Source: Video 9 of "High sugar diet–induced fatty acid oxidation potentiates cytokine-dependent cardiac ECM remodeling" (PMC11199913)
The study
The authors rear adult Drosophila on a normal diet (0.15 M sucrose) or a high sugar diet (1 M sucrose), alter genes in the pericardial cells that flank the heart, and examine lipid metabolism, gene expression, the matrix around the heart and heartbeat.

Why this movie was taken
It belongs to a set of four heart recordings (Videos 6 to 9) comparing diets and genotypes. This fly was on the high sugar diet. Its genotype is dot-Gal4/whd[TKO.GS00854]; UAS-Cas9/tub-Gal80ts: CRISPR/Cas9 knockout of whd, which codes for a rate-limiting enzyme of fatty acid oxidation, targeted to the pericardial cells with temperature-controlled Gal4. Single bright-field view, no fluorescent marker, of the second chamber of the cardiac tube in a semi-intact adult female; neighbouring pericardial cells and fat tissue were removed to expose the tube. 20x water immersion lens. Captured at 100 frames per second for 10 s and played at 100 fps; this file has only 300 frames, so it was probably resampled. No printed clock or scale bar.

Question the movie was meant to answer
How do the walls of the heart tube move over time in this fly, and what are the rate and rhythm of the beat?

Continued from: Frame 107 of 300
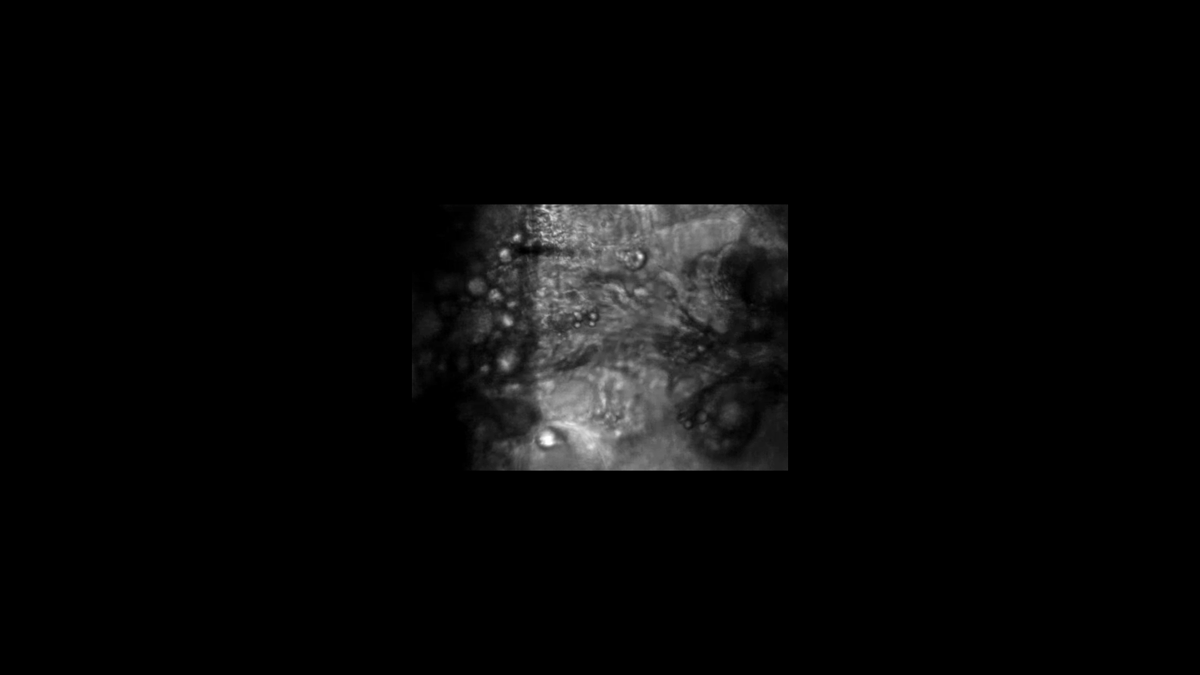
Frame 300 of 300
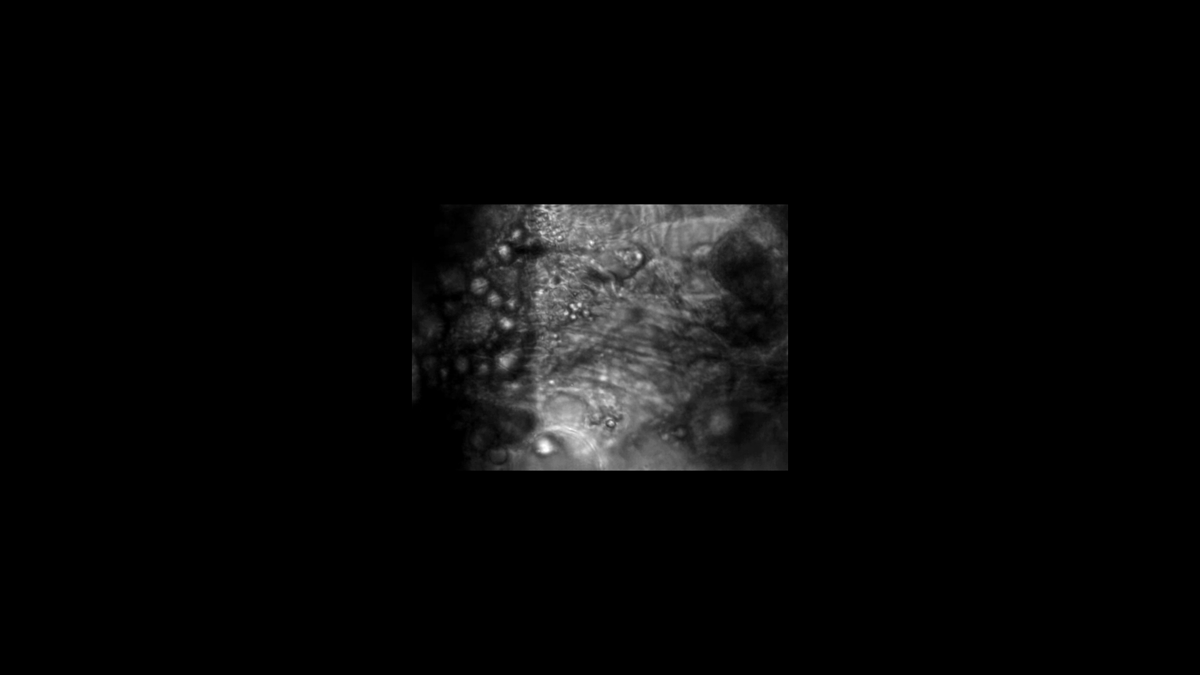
The heart makes ten more contractions, beginning near frames 118, 137, 156, 172, 190, 208, 227, 246, 265 and 284. Most follow 18 to 19 frames apart, near 1.6 beats per second if the file spans 10 s, but the one at 172 comes early, after about 16, and the next follows at the usual spacing without a compensatory pause. The early beat probably reset the pacemaker. The beat at 190 stays contracted about 0.07 s longer than usual, so repolarisation or calcium removal was probably delayed.

The last beat does not relax smoothly: it partly reopens, contracts again, then reaches diastole. The wall is compact at frame 288, and by 291 its droplets have given back about three-quarters of their inward travel. By 293 they and the flanking cluster are back near their systolic positions, although the wall looks less compact than at 288. Both flanks separate again by 295, and the strand sheet stays spread from 298 to 300.

The second shortening and release fit within about four frames, 0.13 s, whereas a usual beat takes about 0.3 s. This is probably a premature beat or afterdepolarisation before recovery was complete; a pull from a neighbouring segment is possible. Pacing is mostly regular with occasional lapses, whose link to whd needs more flies.

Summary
The fly heart is a myogenic tube. Pacemaker depolarisation probably triggers calcium entry and nearly synchronous shortening of circular myofibrils; calcium removal and elastic recoil then reopen the wall. Sixteen contractions occur, with onsets near frames 9, 27, 45, 63, 82, 100, 118, 137, 156, 172, 190, 208, 227, 246, 265 and 284. If the file spans 10 s, each typical beat shortens in about 0.1 s, holds for about 0.1 s and relaxes quickly, with a slower settling tail, then rests for about 0.2–0.3 s. Contraction gathers the wall into a compact band (frame 83), and rest spreads it into strands. Most beats repeat closely, but the one at 172 comes early, the contractions at 190 and 284 last longer, and the last partly releases and shortens again (frames 291–295). Tissue returns almost to its starting position (frames 1 and 300), so no contracture is evident. Whd was targeted in pericardial cells, so any cardiac effect would probably be indirect.

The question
The movie answers this partly. Both flanks converge on the midline and recoil (frames 9–20, 27–37 and 100–107), with a lengthwise movement that outlasts the inward one. Across 15 intervals the onsets average 18.3 frames, 0.61 s or 1.6 beats per second. Intervals range from about 15 to 19 frames with a standard deviation near 0.9, almost all from the early beat at 172. Diameter and fractional shortening were not measured.

The companion recordings put this in context. The normal-diet driver control beats every 14–15 frames and very regularly. The high-sugar driver control is erratic (16–28 frames), and several of its contractions partly release and shorten again, like the last beat here. The high-sugar fly with whd knockdown varies less (about 18–23 frames). High sugar also raises arrhythmia in other work (PMC3542070). This whd knockout fly therefore beats more slowly than the normal-diet fly but far more regularly than the high-sugar control, which would fit a protective effect of whd loss. With one fly of each kind, that is only a suggestion.

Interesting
1. Rhythm lapses are brief: one early beat (172), one long contraction (190–199) and one interrupted relaxation (284–297). They could mean early pacemaker firing, delayed repolarisation or extra calcium release; KCNQ and hERG-type channels contribute to adult fly heart function (PMC5459509). I am sure of the timing, not the cause. Calcium imaging with membrane recording across many flies would test it.

2. Before all sixteen beats, the tissue is tugged slightly lengthwise, away from the dim end, one or two frames before the wall narrows (for example frames 8, 26, 62 and 99). A neighbouring segment may contract first, although tissue outside the tube also moves, so a body-wall movement is possible. Filming several chambers together would decide.

3. The two sides differ in timing. The wall droplets trail the opposite flank at the start of every beat, by less than a frame. Along the flank-side margin, wall farther from the dim end releases one to two frames before nearer wall (frames 51, 88 and 106). The middle and opposite margin do not show that gradient, so local attachment or loading seems likelier than a simple repolarisation wave. Focus shifts limit this; voltage imaging would test it.

4. A pale strand links the contracted tube to a droplet cluster (frames 47 and 83). It may be matrix or an alary fibre that aids recoil, but its role is a guess. Pericardin and phalloidin staining would identify it, and laser cutting during filming would show whether reopening slows.

